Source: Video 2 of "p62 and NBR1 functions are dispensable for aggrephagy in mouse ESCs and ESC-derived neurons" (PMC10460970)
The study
The authors use CRISPR/Cas9 in mouse embryonic stem cells to tag or mutate the endogenous selective-autophagy cargo receptor p62, and to knock out p62 or the related receptor NBR1. They study the stem cells and neurons derived from them to test what these receptors do in aggrephagy, the autophagy of protein aggregates.

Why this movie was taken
It is part of the basic description of the tagged, otherwise wild-type line (mScarlet–p62 WT), before any mutants are examined. Neurons at day 21 of differentiation (DIV21) were stained with DAPGreen for 1 h 30 min and filmed live on a spinning disk microscope (63x objective, 37°C). The caption gives red as mScarlet–p62 (endogenous p62) and green as DAPGreen, a dye that fluoresces when incorporated into autophagosomes and lysosomes. The frames show magenta and green; magenta presumably replaces red, but this is not stated. Single merged panel, 80 frames, 4 min in total (about 3 s per frame, calculated). Scale bar 20 µm.

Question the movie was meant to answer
Where in live neurons are the p62 and DAPGreen signals, how do they relate to each other, and what, if anything, changes over time?

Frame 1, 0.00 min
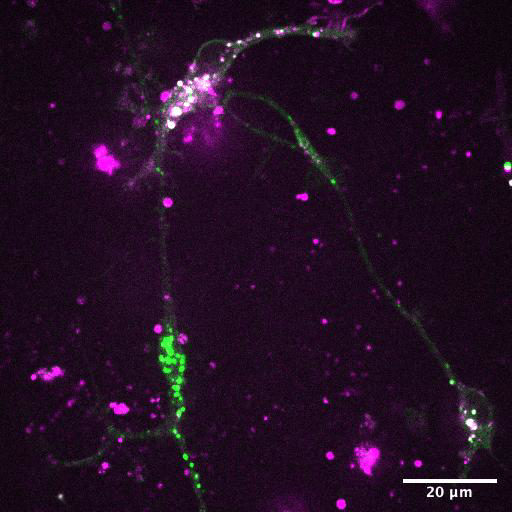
These neurons carry mScarlet on their own p62, a receptor known from other work to cluster ubiquitinated cargo and bind LC3 on the growing autophagosome membrane. The autophagosome then fuses with lysosomes, and p62 is degraded with its cargo. In other neurons, many autophagosomes form far out in the axon and travel toward the soma (PMC5385568). DAPGreen stains early autophagosomes and late autolysosomes alike (PMC5947577), so overlap suggests p62 on or inside these organelles, without showing which stage or whether degradation is proceeding. The movie asks where p62 meets this pathway in unmutated neurons, and whether the organelles move or change over four minutes.

At the start, the compartments differ. The upper cell body holds many p62 puncta that coincide with DAPGreen, and more are strung along its thick process; the lower right soma has a few. Beside the upper soma, two thin branches converge on a DAPGreen-rich thickening with a faint fringe on its flank, perhaps growth-cone-like, from which the long process to the lower right soma continues. By contrast, a swollen segment along the long descending process is packed with DAPGreen vesicles with little detectable p62, and similar vesicles line the thin process beyond it. These may be lysosomes, or autophagosomes carrying other cargo; whether the swelling is a varicosity or a small cell body is unclear. Many mScarlet-channel bodies lie outside any traceable neurite, probably debris or autofluorescence, so they shouldn't be counted as neuronal p62. One frame cannot show transport.

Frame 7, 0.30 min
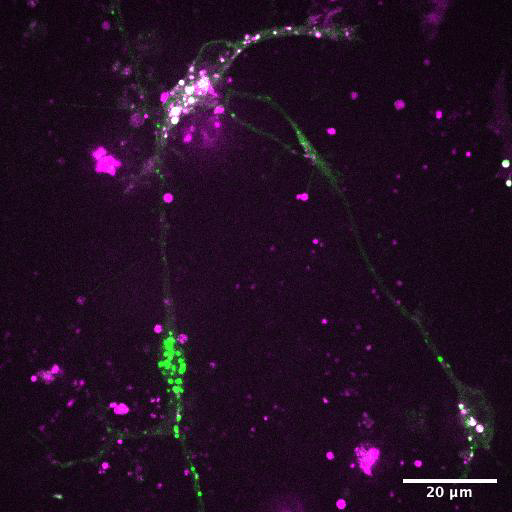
The neurons are moving part of this organelle pool along their processes in both directions. At the lower right soma, a DAPGreen vesicle waits at the neck, runs roughly 9 µm away from the cell body near 1 µm/s, then by 0.30 min lies 4-5 µm closer again, so it has probably reversed. That pace fits motor-driven transport on microtubules, not diffusion. While it waits it clearly carries mScarlet-p62 as well, so it is a candidate p62-bearing autophagic organelle; in motion the two signals separate or fade, as expected if the channels are exposed in turn.

Beside the upper soma, another DAPGreen vesicle leaves the thickening and covers about 17 µm of one thin branch in 15 s, slowing from about 1.6 to 0.6 µm/s before stopping near the branches' meeting point by the upper soma. It may have come from the long process beyond the thickening one frame earlier.

Below the swelling, one vesicle moves 4-5 µm back up to the branch point and queues there, while the farthest steps outward, so this process carries traffic both ways. The swelling stays packed and its vesicles only shuffle locally. In both somata and the thick process, p62-DAPGreen puncta shift position while most bodies outside the neurites stay put, so stage drift is not the cause.

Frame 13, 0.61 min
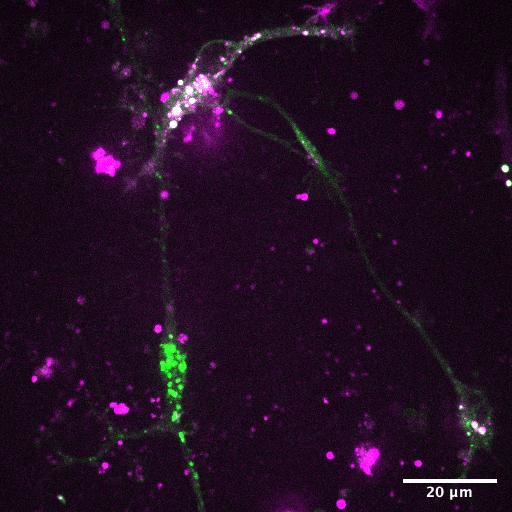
The lower right soma has taken a DAPGreen vesicle back in. The vesicle that lay out along the process moves toward the cell body in uneven steps, covering about 7 µm in 15 s, near 0.5 µm/s with a slow stretch partway, and then fades into the neck. Its path continues from the outward run, so reversal now looks much likelier than a second vesicle. A fainter punctum farther out at the neck stays in place throughout and dims rather than moves. Such stop-and-go return suggests dynein, or a switch between opposing motors, but microtubule polarity here is unknown. The p62 seen on this vesicle while it was parked is hard to detect as it moves.

The vesicle that ran along the thin branch beside the upper soma now hovers near the branches' meeting point, moving little.

At the lower exit of the swelling, more vesicles close up at the branch point, then one advances past it and pauses, so this store probably exchanges vesicles with the thin process; crowding makes its identity uncertain. The rest only jostle, still with little p62. In the upper soma, p62 and DAPGreen remain together on clustered puncta, while those along the thick process have respaced, so p62-positive organelles are mobile too. Nothing yet shows fusion or p62 loss.

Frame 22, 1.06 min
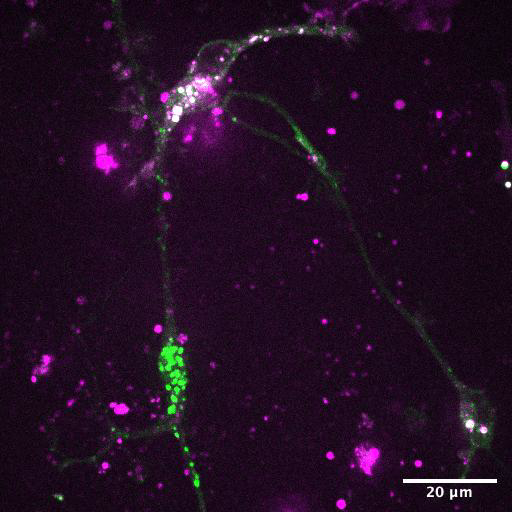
The swelling now seems to be feeding vesicles into the thin process below it, which supports the earlier idea that this store exchanges with its neighbour. The DAPGreen vesicle paused past the branch point holds until about 0.76 min, then advances roughly 5-6 µm by 0.91 min at about 0.6 µm/s, reaching the vesicles ahead. Others then gather at the exit, and by 1.06 min two occupy the stretch it vacated. A pause followed by a directed run fits motors re-engaging on microtubules, though crowding and 3 s sampling make individual identities uncertain. The swelling stays full, so any loss is small or balanced by supply.

Some vesicles near the exit briefly show mScarlet-p62 too, so the store may not be wholly p62-negative; offset exposures could contribute. In the lower right soma, two p62-DAPGreen puncta move apart, from about 2 to 3 µm, both keeping both signals: local repositioning, without visible fusion or p62 loss. The small stationary DAPGreen vesicle at that soma's neck brightens again without moving, probably by coming back into focus, which suggests a tethered organelle that others pass.

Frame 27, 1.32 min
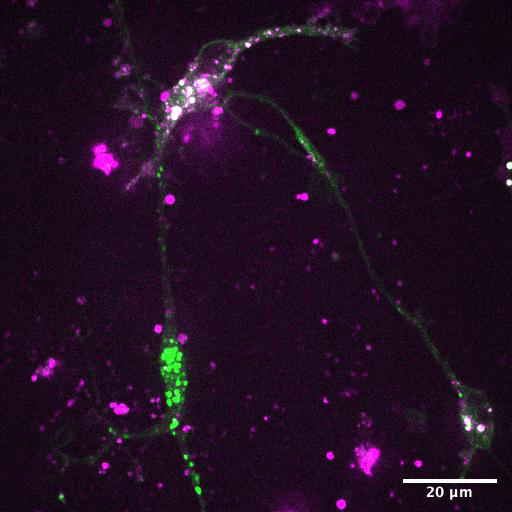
The neurons are running long-range and local transport at once. On the long process joining the lower right soma, a faint DAPGreen vesicle appears outside the thickening by 1.11 min and advances about 21 µm toward that cell body by 1.32 min. It averages about 1.7 µm/s, with steps from roughly 0.7 to 2.6 µm/s. That is faster than the 0.4-0.5 µm/s average reported for autophagosomes moving toward the soma in other cultured neurons (PMC5385568), so it could be another acidic or autophagic organelle; if this is that cell's axon, the direction suggests dynein, but polarity is unknown. On the thin branch beside the upper soma, the vesicle that had waited near the branches' meeting point jumps 3-4 µm back toward the thickening, then nearly stops, so one organelle can run both ways. The fast vesicle shows no p62 above the faint level seen on the swelling's vesicles; the branch vesicle shows little.

At the swelling's lower exit, a vesicle creeps about 3 µm to the branch point, far more slowly, perhaps because crowding or weak motor engagement limits it. Pale patches there may be p62 or sequential exposure. In both somata, p62-DAPGreen puncta persist and only rearrange, without clear fusion or p62 loss.

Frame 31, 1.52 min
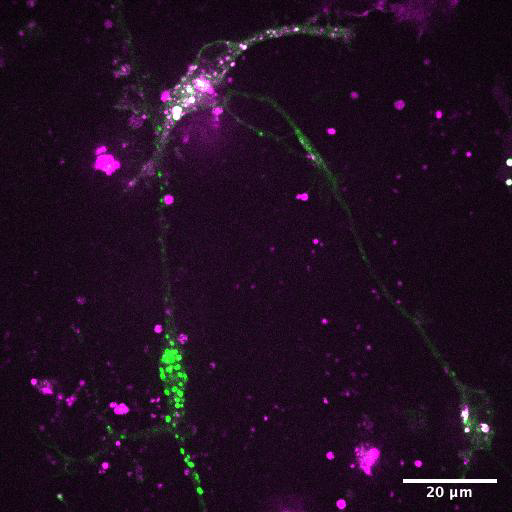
The swelling releases a whole group of vesicles into the thin process below, the clearest sign yet that it supplies that process. The DAPGreen cluster at the branch point first creeps about 2 µm in 6 s. By 1.47 min it has jumped roughly 3 µm further, near 1 µm/s, with vesicles trailing in single file back to the exit. By 1.52 min they crowd behind those already ahead, leaving only a few in between. Creep, then a burst, suggests an obstruction at the branch clearing or motors engaging together, though neither is visible. The swelling remains full. The cluster's pale patches are not evident once it spreads, so they are weak evidence for p62 cargo.

The lower right soma sends p62-positive material out to its process. A p62-rich punctum with weaker DAPGreen leaves the neck, travels about 6-7 µm outward in 9 s, near 0.7 µm/s, and by 1.52 min has turned back about 3 µm. The inbound DAPGreen vesicle reaches the same stretch around 1.47 min and is then lost, so the two meet or pass; contact isn't resolved. Inside, one p62-DAPGreen punctum elongates and a smaller one appears beside it, perhaps two organelles separating or refocusing. The upper soma retains its p62-DAPGreen puncta.

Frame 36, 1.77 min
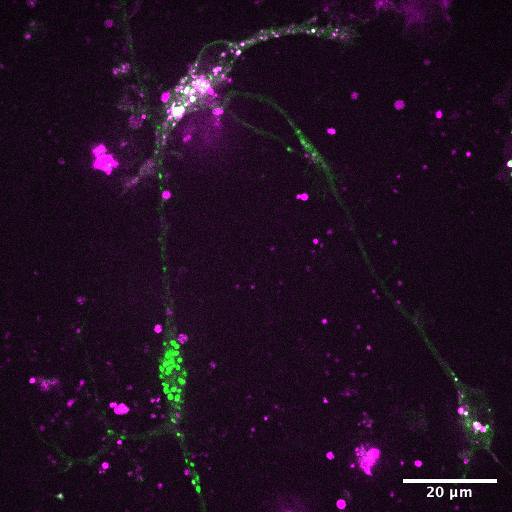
The swelling is now being supplied from above as well as emptied below, which supports the earlier guess that it stays full because arrivals balance losses. A faint DAPGreen vesicle leaves the group just below the upper soma and travels roughly 14-15 µm down the connecting process toward the swelling. It averages near 1 µm/s, slowing midway and then accelerating, as expected of motor-driven microtubule transport. It has not arrived yet, and no p62 is obvious on it. At the lower exit, stragglers clear the neck and another vesicle passes the branch point, while those already ahead bunch without advancing far. The store therefore looks like a way-station with through-traffic, though its cause is unknown.

Beside the upper soma, the stalled branch vesicle creeps about 3 µm, then covers nearly 4 µm in one interval. In the lower right soma, p62-DAPGreen puncta regroup and some now lie side by side. Their signals are offset, plausibly because they moved between exposures; neither fusion nor p62 loss is evident.

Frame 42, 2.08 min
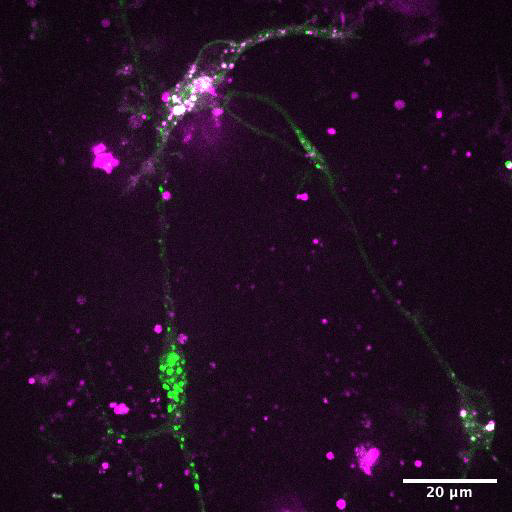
The vesicle that stalled and jumped along the thin branch beside the upper soma now reaches the DAPGreen-rich thickening where that branch meets the long process. It covers about 4 µm in one 3 s interval, then slows to roughly 0.3-0.4 µm/s and lingers at the junction's lower edge, leaving the branch clear. Braking there could mean motor detachment or a switch of microtubule tracks; docking or fusion isn't resolved. The same flank of the thickening begins to spread a thin, ribbed fan, from about 17 to 26 µm². This looks like growth-cone-type protrusion, seen through faint DAPGreen in the process; actin isn't labelled.

Supply from above continues. The group below the upper soma stays parked until about 1.97 min, then advances 2-2.5 µm in 6 s. A vesicle now just above the swelling is probably the earlier traveller, though it cannot be tracked throughout. New vesicles enter the lower neck while the leading ones barely advance, so this process moves in pulses and queues.

In the lower right soma, p62-DAPGreen puncta rearrange by 2-3 µm, one cluster ending near the cell edge. At its neck, a p62-positive vesicle moves in and out. p62 persists in both somata, with no visible clearance.

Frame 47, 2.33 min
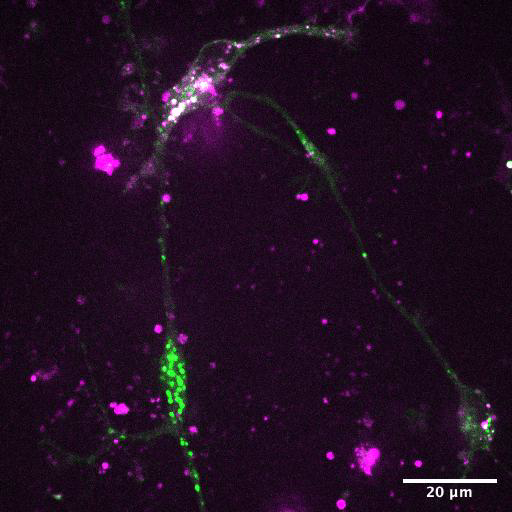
The vesicle that braked at the branch junction resumes its run, so that stop was a pause rather than permanent docking. It creeps out of the junction, then covers about 21-22 µm toward the lower right soma in 15 s, accelerating from roughly 1 to 2 µm/s before easing off. It follows the same direction as the earlier fast traveller. It is probably the vesicle that ran up the thin branch in the first 0.3 min, so this organelle has made a round trip: a single vesicle can reverse, presumably by shifting between opposing motors. If the fringed thickening is a growth cone of the lower right neuron, this run heads home toward the soma, as dynein would carry it; polarity is still unknown. Its p62 is weak at most while it moves fast.

A second vesicle leaves the group below the upper soma and runs about 15 µm toward the swelling, slowing at the end, which strengthens the case for resupply. Inside the swelling, vesicles re-form into loose rows while its lower neck thins out.

In the lower right soma, p62-DAPGreen puncta are lost from one side, small vesicles gather along the opposite edge, and a p62-rich body with little DAPGreen becomes distinct there. Movement or refocusing explains this better than p62 degradation within seconds.

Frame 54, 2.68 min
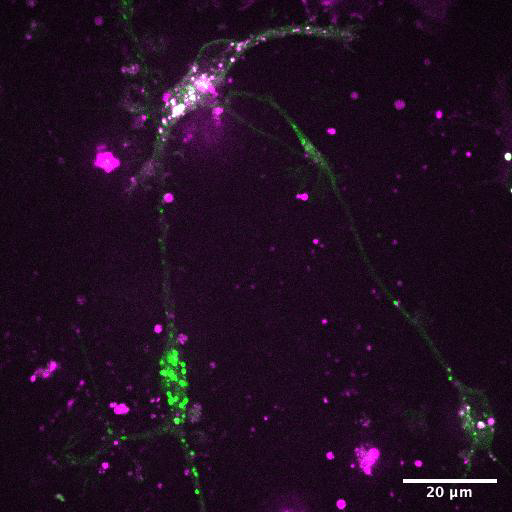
The upper neuron's process now delivers a vesicle to the swelling, completing the route suggested by earlier partial runs. The DAPGreen vesicle that had slowed above the swelling moves about 14 µm down to its upper neck by 2.63 min, at about 1.3 µm/s around the middle and near 0.5 µm/s at the end. It then merges visually with the store, so fusion cannot be judged. It looks p62-positive briefly at 2.58 min, but only while passing a p62 spot already there, so this is not evidence of cargo.

On the process to the lower right soma, the fast vesicle stalls until about 2.53 min, shifting back and forth by 1-2 µm, then runs 11-12 µm at a steady 1.2 µm/s toward the soma. Opposing motors or a temporary tether could explain the stall. Two DAPGreen vesicles, with at least faint p62, come out of that soma's neck and end roughly 5-7 µm farther out, so outward traffic is building as the inbound vesicle approaches. Behind it, the ribbed fan on the thickening widens from about 27 to 40 µm², a continuing protrusion.

Inside the soma, puncta again occupy the side that had emptied, supporting movement or refocusing over p62 degradation. The p62-rich body at the opposite edge persists.

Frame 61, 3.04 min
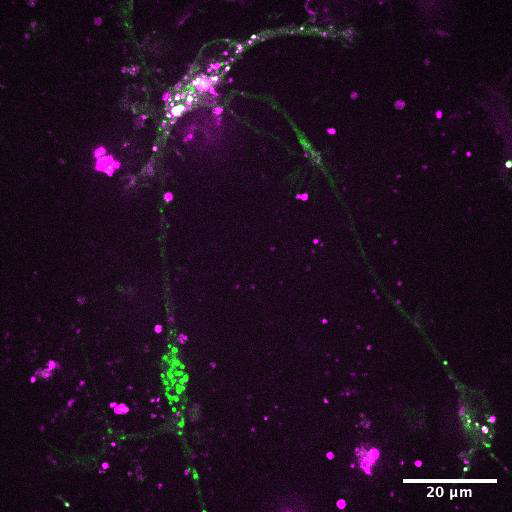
The lower right neuron keeps drawing in DAPGreen vesicles, but now with traffic both ways on one process. The earlier traveller covers a further 16 µm or so toward that soma in 21 s. It moves at 0.4-1 µm/s at first, peaks near 1.4 µm/s, then slows to about 0.5 µm/s some 5 µm short. Meanwhile a vesicle at the neck moves about 3 µm farther outward by 2.78 min and is then lost from view, so the two may have met or one left focus; identity afterwards is probable, not certain. Opposite movements on one process fit competing kinesin and dynein. The traveller now shows p62 in its sharpest samples, less than the somatic puncta but well above the swelling's vesicles, so it probably carries p62 on or in an autophagic organelle; the outward vesicle also has a weaker p62 signal.

The swelling loosens from dense clumps into separately resolved vesicles, some reaching its upper neck. Others queue at the branch point while the stretch beyond empties, again a pulse-and-pause pattern. The fan on the thickening stays spread.

p62-DAPGreen puncta persist in both somata, and one now sits in the process below the lower right soma, suggesting that p62-positive organelles can also leave the cell body.

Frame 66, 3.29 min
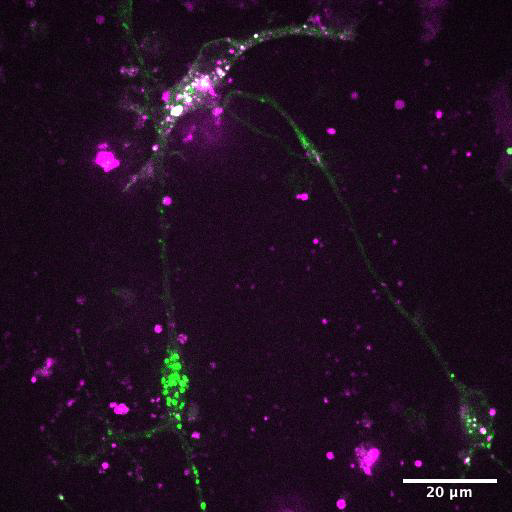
Long-range traffic has largely paused, so these neurons now mostly hold and reshuffle their organelles. The DAPGreen vesicle approaching the lower right soma covers about 2-2.5 µm in the first 3 s, near 0.8 µm/s, then slows and parks just short of the cell body. It rests where the stationary neck vesicle sat earlier in the movie, so this may be a favoured stopping place, through tethering or motor detachment. The exception lies beside the upper soma, where a DAPGreen vesicle on the upper of the two thin branches moves 4-5 µm away from the thickening.

Below the upper soma, the small vesicles that could supply the swelling stay put for all 15 s. The swelling's vesicles draw back from its upper neck and pack together again, so the earlier loosening was reversible. One vesicle on its side branch creeps, then jumps toward the swelling, about 5-6 µm in all, perhaps a further source of supply.

The p62-DAPGreen punctum in the process below the lower right soma moves about 2 µm back toward the cell body, mostly late. It is mobile, but its position alone no longer supports exit from the soma. p62 persists with DAPGreen in both somata.

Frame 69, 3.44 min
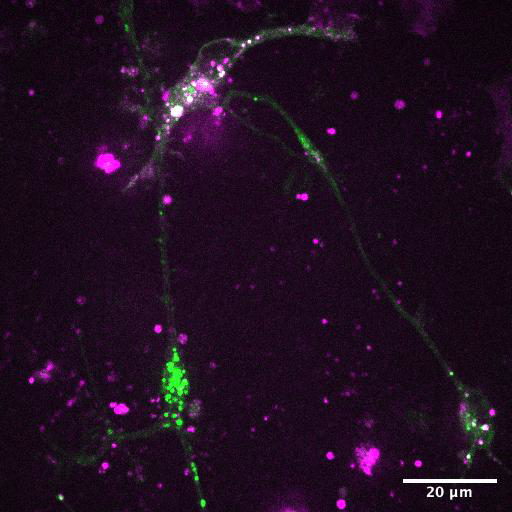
The neurons remain in a holding phase, and the clearest directed movement is now of p62-positive material. Below the upper soma, a p62 punctum with some DAPGreen moves about 2 µm toward the cell body, at roughly 0.3-0.4 µm/s for 6 s before nearly stopping. That suits a short motor-driven step, though its adaptor and motor are unknown. On the upper neuron's thick process, p62-DAPGreen puncta respace into a short row.

DAPGreen vesicles elsewhere barely travel. One on the thin branch steps about 1.5 µm away from the junction and parks; the small ones below the upper soma and the one outside the lower right soma hold still. The swelling packs more tightly, while several vesicles spread across its lower end. One now sits at the side-branch mouth as the branch's nearest vesicle disappears, so it probably came from there.

A pale punctum appears at the lower right soma's neck, perhaps repositioned or refocused p62-DAPGreen material. Neither soma visibly clears its p62.

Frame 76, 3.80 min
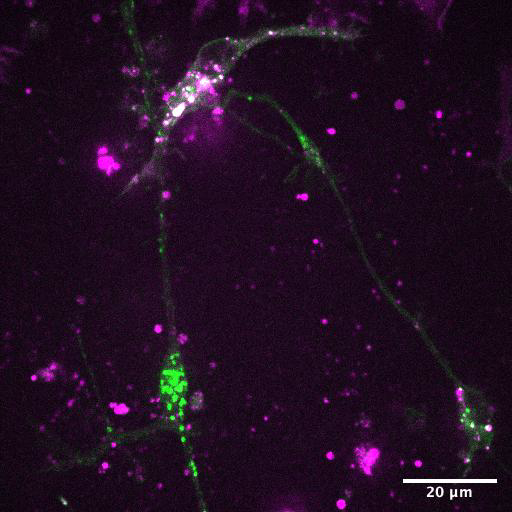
The holding phase ends, and p62-positive cargo now makes long runs of its own. Beside the upper soma, a small p62 punctum with weak DAPGreen waits near the meeting point of the thin branches, then covers about 14 µm toward the thickening in 9 s, near 1.5 µm/s. On the lower right neuron's process, another p62-DAPGreen punctum moves about 6 µm away from that soma by 3.80 min. Speeds and persistence fit microtubule motors, so p62 is not confined to slow somatic organelles.

The vesicle parked outside the lower right soma holds until about 3.54 min, then creeps 2-3 µm inward. A blurred p62-rich body slides about 4 µm along that cell's edge to meet it and turns sharp at 3.80 min, just as the p62-rich body at the opposite edge vanishes. A focus change is likelier than new p62 or degradation, and the sliding body may lie on the cell rather than in it. The two are side by side, without evidence of fusion.

Below the swelling, the leading vesicle leaves the field between 3.54 and 3.65 min, and from about 3.70 min others file past the branch point, another pulse of release. Above it, one vesicle steps about 2.5 µm back toward the upper soma, so this process is not a one-way supply line. Both somata keep their p62.

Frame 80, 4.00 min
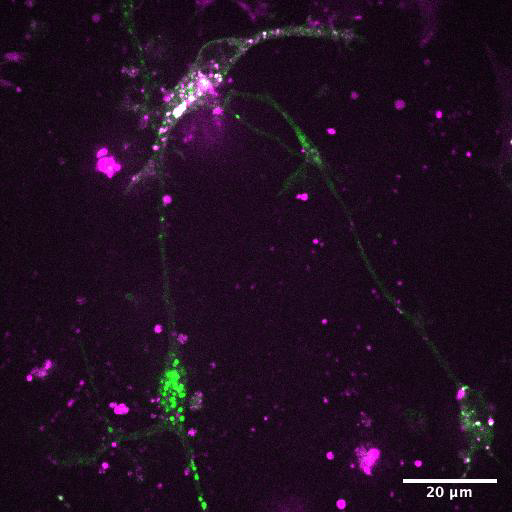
Both ways of handling organelles, storing them and moving them, are still running as the movie ends. The swelling's released vesicles advance about 5 µm down the thin process in the first 6 s, near 0.8 µm/s, then slow behind others bunched farther on, while vesicles re-enter from beyond the field. By 4.00 min the neck is empty while the swelling stays packed: another pulse. Above it, one vesicle moves about 3 µm farther toward the upper soma, again against one-way supply.

Beside the upper soma, a DAPGreen vesicle retreats toward the fork, then one appears on the other fine branch; if they are the same, it switched microtubule tracks. The fan on the thickening is still spread. The p62-DAPGreen punctum on the lower right neuron's process continues about 5 µm away from that soma, mostly early, then stops: outward transport of p62-positive cargo. At that soma's neck, p62 and DAPGreen signals lie side by side, giving no support for fusion.

p62 puncta re-form a row in the thick process and persist in both somata. Over four minutes, the neurons mainly redistribute these organelles; degradation remains untested.

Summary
Neurons form autophagosomes around cargo, move them along microtubules and mature them into degradative organelles; p62 links ubiquitinated cargo to LC3 on the forming membrane. Here the organelles mainly move and regroup. From 0.00 to 4.00 min, both somata and the upper neuron's thick process hold puncta carrying mScarlet-p62 and DAPGreen. The swelling on the descending process stays packed with DAPGreen vesicles showing little p62. It exchanges vesicles in both directions: some return from below in the first 0.5 min, groups leave (about 0.8-1.1, 1.4-1.5 and 3.7-3.9 min), and at least one arrives from above by 2.63 min, although others step back toward the upper soma late on. On the process to the lower right soma, vesicles run inward at up to about 1-2 µm/s (1.11-1.47 and 2.1-3.2 min), with pauses, reversals and outward traffic. One of them probably ran up a thin branch at 0.0-0.3 min, turned, and travelled back past the thickening to that soma. p62-positive puncta travel too (1.3-1.5 and 3.5-3.9 min). The thickening spreads a growth-cone-like fan from about 1.8 min. Traffic quietens at 3.1-3.5 min, then resumes. Motors probably drive the runs, but which ones remains unknown. Neither fusion nor p62 degradation is demonstrated.

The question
The movie answers this partly. Location is clear: the frames at 0.00, 2.08 and 4.00 min show p62 coinciding with DAPGreen on many puncta in the somata and thick process, whereas the swelling's vesicles are DAPGreen-rich with little detectable p62. Moving organelles vary: some have no clear p62 (1.32 min), the main traveller has a modest signal (around 2.8-3.1 min), and some are p62-rich (1.47 and 3.75 min). So the overlap is strong but depends on compartment and organelle. p62-only bodies outside neurites are uninterpretable without an untagged control. Over time, positions change and the overall pattern persists. Overlap is consistent with p62 on or in autophagic organelles, but cannot show autophagosome stage, lysosomal delivery or turnover.

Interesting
1. The thickening where two thin branches meet the long process spreads a ribbed fan, from about 14-19 µm² before 1.8 min to about 40 µm² at 2.7-3.0 min, and it stays wide. It resembles a growth cone, or the growth-cone-like actin waves described in younger cultured neurons (PMC4805541). If it ends the lower right neuron's process, the inward runs would be retrograde. I am fairly sure of the spreading, less of its identity. Labelled actin, microtubule plus-ends and an axon marker would test this.

2. Vesicles moving in these neurites differ in p62, from undetectable to more than their DAPGreen. They could be autophagosomes with different cargo loads, or some may be lysosomes whose p62 is already degraded. Confidence is moderate, because sequential exposure and video compression blur weak signals on fast, bright vesicles. LC3 and LAMP1 reporters with simultaneous two-channel imaging, with and without bafilomycin, would separate these.

3. The swelling's DAPGreen store shifts: its upper boundary retreats roughly 5-7 µm between 0.00 and 4.00 min while its lower exit stays near the branch point, and p62 spots in the process just above it move the same way. Slow bulk movement of the process's contents, or a small soma with its own lysosome pool contracting, could explain this. I am moderately sure of the shift, not its cause. Nuclear, LAMP1 and microtubule labelling could test this.

